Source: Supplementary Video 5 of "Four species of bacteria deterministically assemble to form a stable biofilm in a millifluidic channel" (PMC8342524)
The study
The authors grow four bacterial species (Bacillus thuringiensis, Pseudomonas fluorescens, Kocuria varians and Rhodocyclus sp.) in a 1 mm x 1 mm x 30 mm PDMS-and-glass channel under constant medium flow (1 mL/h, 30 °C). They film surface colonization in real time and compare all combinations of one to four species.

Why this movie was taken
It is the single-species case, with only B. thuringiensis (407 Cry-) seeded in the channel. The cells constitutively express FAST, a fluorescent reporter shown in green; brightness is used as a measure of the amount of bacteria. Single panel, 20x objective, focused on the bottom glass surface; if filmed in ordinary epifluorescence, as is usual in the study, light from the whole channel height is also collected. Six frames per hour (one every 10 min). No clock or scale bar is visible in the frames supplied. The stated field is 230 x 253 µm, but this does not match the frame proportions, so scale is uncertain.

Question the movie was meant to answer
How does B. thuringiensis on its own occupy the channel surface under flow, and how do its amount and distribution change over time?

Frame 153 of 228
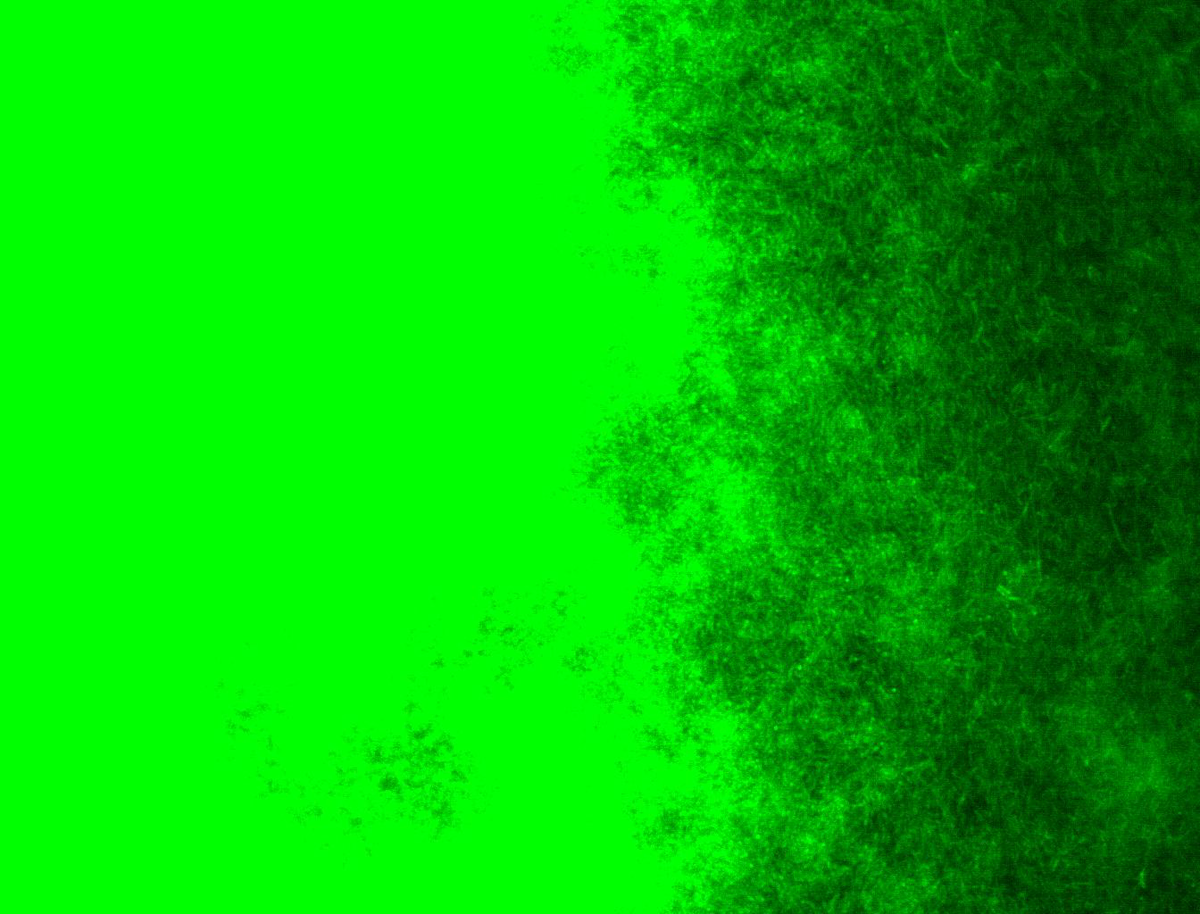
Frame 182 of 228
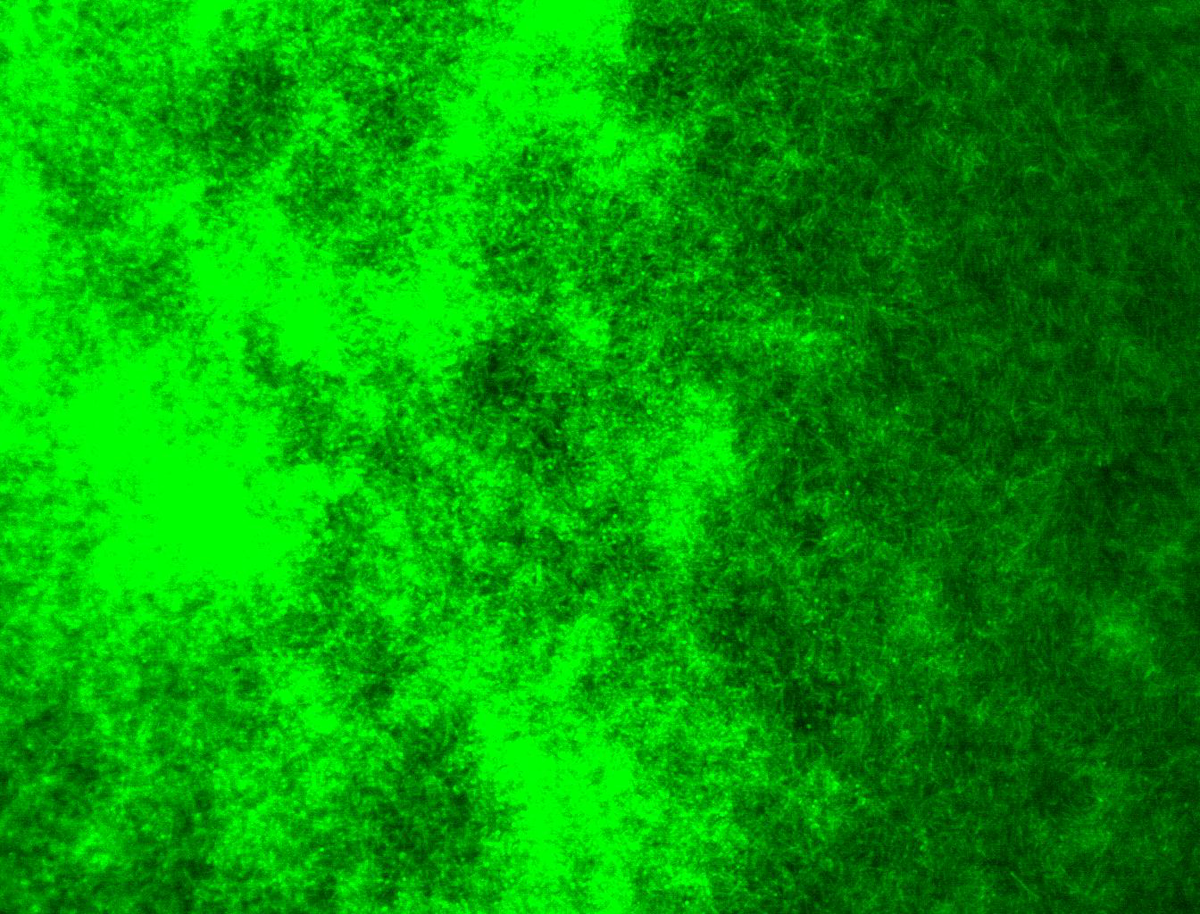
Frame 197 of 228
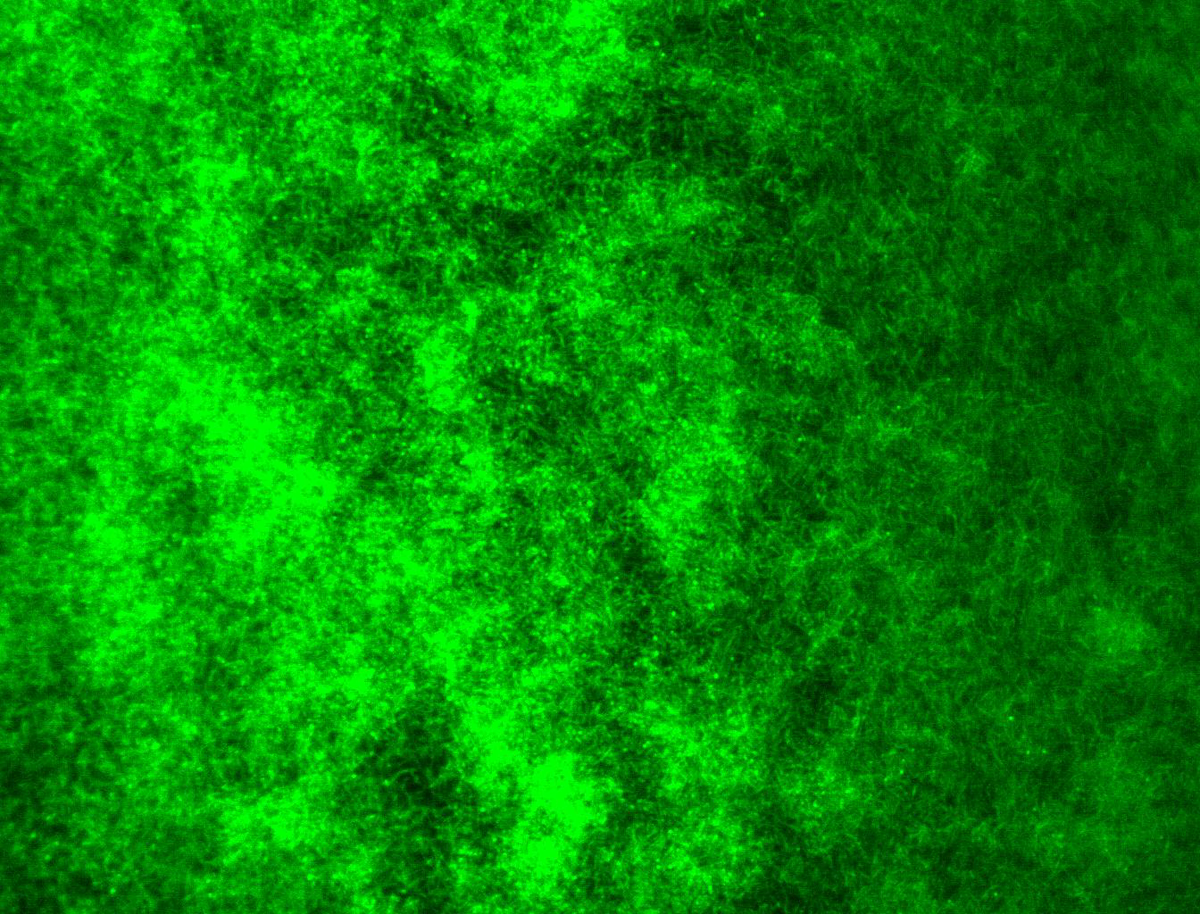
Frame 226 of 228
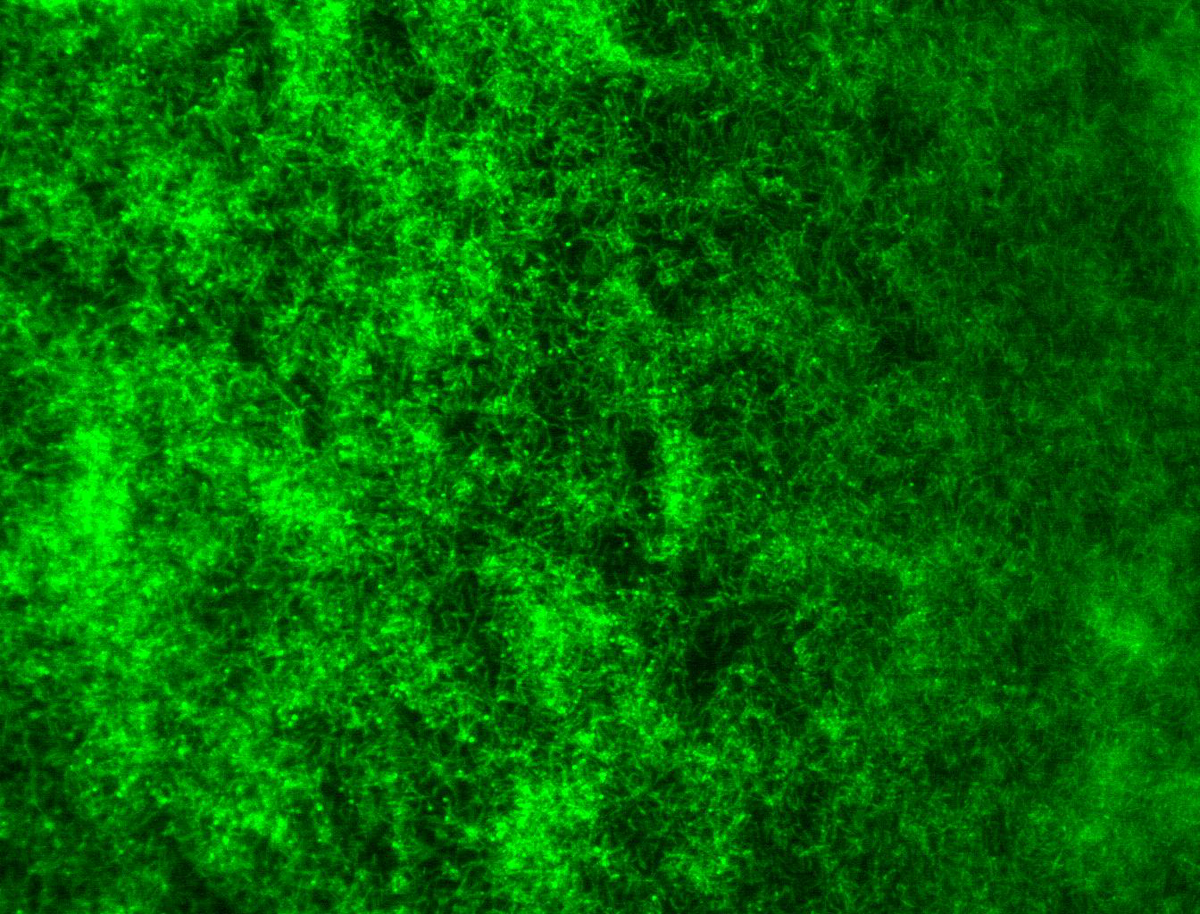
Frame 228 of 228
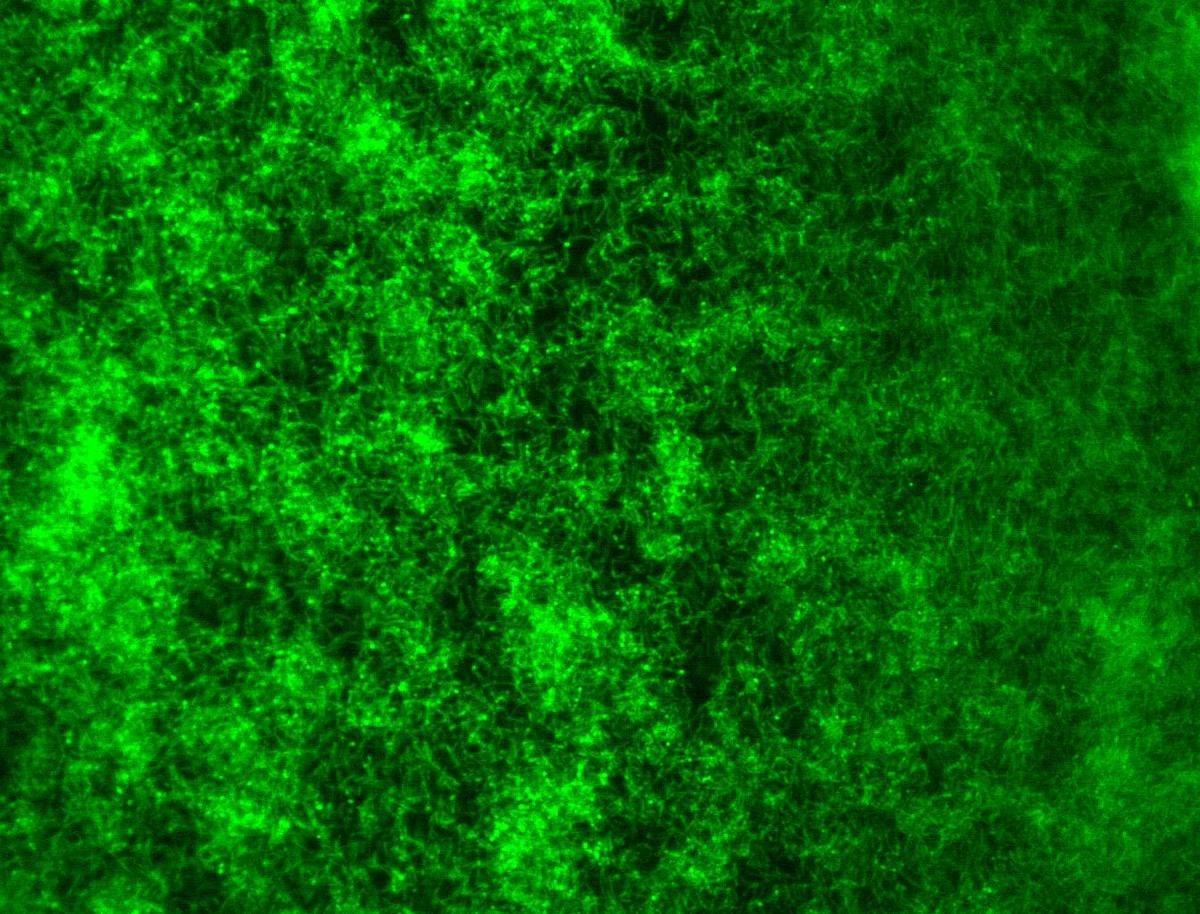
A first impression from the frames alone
The far carpet's late diffuse glow looks local, so it may hide biomass above the glass. Seen: late in the movie, gaps in the former thick zone and near the old front become nearly black, while the far carpet, farther from the mass, keeps an even, blurred glow and does not fade as the thick side thins. Inference: stray light from the biofilm should fall with distance and decline with it, so it cannot explain most of the late glow. Cells held above the glass, ceiling growth, or a carpet no longer lying in the focal plane are better candidates. The far side may therefore have gained out-of-plane biomass unnoticed. A tilted focus or uneven background is still possible.

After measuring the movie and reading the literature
The far carpet's late glow is local
As the thick side of a single-species bacterial film thins out, the far side keeps a steady glow of its own, whose graininess is about what a denser layer of cells near the glass would give, so a large hidden mass above the glass is not needed, though a raised part, mainly at the lower right edge, is not excluded.

The height of the far-side cells cannot be measured here: there is no confocal stack of Bt alone, and none of the three other movies opened can test it. What follows is one movie of one channel.

The steady glow is real. The far band rises from a median of 40 at frame 111 to 90 at frame 202 and 93 at frame 228, while the thick side drops from clipped 255 to 114. From frame 190 the far mean is flat, and it does not follow the thick side frame by frame. Gaps near the old front reach 28-29 against a far floor of 44, but are not near black: at the start they were 5-6. Light spilling from the thick mass is therefore unlikely as the main late source.

The step from "diffuse" to "above the glass" is weaker. A crowded layer looks hazy because it has few gaps. I stacked early sparse frames, randomly shifted, to the late brightness and compared 12 far tiles. Depending on the assumed background, 10, 8 or 6 of 12 tiles are at least as grainy as the haze-free stack; 9-10 of 12 beat the stack with 20% haze and 11-12 of 12 beat it with 40%. Gaps are darker, relative to the mean, than in the stack in 12 of 12. Filaments are visible by eye, and texture strengthens late.

Several results go the other way. Inner tiles pass in 6 of 6, but outer tiles match the haze-free stack in only 4, 2 or 0 of 6, and the two lowest are near the 40% haze level. Long-lived soft patches are there, and coarse patchiness exceeds the stack. An unshifted stack suggests 16-28% haze. Cells near the front became brighter or more clumped; if far cells did the same, hidden light could be some 40-70%. So near-plane cells making most of the far glow is a 65% judgement, not a demonstration.

Ceiling growth is unlikely from the four-species confocal data and the dark mid gaps. Tilt is not seen early. Fluorogen background is unlikely from E. coli work, untested here.

The paper plots the Bt-alone rise and fall as whole-image means and states that the optics collect the whole height, but shows no Bt-alone edge-centre profile or stack. What remains is a small observation: in this movie the far side held its signal while the edge shed.

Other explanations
1. Most far light comes from above focus (reader's idea), about 20%. For: points 1-4 above; widefield NA 0.45 collects the whole height (Supp Fig 8). Against: 11-12 of 12 tiles exceed the 40% haze null, floor below null in 12 of 12. As a minor, local part: likely.
2. Ceiling growth as main cause, about 3%. Against: confocal shows Bt on the bottom, top near zero to about 27 h (Fig 5a), but in the four-species film; field-wide haze is at most about 20 levels given mid gaps at 28-29. Not tested for Bt alone.
3. Stray light from the thick mass as main late cause, about 4%. Against: far mean flat while left falls; no frame-level correlation. May have added at the peak: contrast 0.077-0.079 against null 0.085-0.099 at f135-153. Clipping hides the peak.
4. Tilt or focus change as main cause, about 5%. Early spectra show mild softness at both edges, no left-right tilt (0.0723 right, 0.0450 left, f20-45); late 0.0707 and 0.0678. A late lift of the carpet would look like rival 1.
5. Fluorogen or uneven background, about 3%. Start background flat at 9-10; no fluorogen background in FAST-free E. coli biofilm (PMC6037777). No cell-free channel movie was available, so not tested here.

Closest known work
Nearest: PMC8342524 (opened, source): reports the Bt-alone rise and fall, random detachment, edge shift in 4S, and whole-height light collection. What is left: the far side keeping its signal in this one movie. PMC6037777 (opened, passages): same group, FAST in E. coli; no fluorogen background; other species, no spatial haze. PMC9307998 (opened, passages): E. coli, same millifluidic approach and optics; confocal of the surface layer. PMC11735801 (opened, passages): B. subtilis under flow, pillars with streamers above the base, a known kind of raised biomass; other species and shear. PMC7912878 (search abstract only): Bt 407 pellicle, static tube.

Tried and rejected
Unshifted null: gives about 16-28% haze; replaced because early objects persist between frames and inflate its contrast, so the result depends on this choice. Variance-based in-focus fraction as an absolute measure: rejected, exceeds 1 in mid and farmid. A check returned nothing; rerun in parts. Persistence: far coarse pattern r=0.80 at 10 min and 0.72 at 1 h, fine 0.23 and 0.17: patches are long-lived, not passing flocs, but this gives no height. No repeated frames. Background level 7-9 is assumed and changes the tile count.

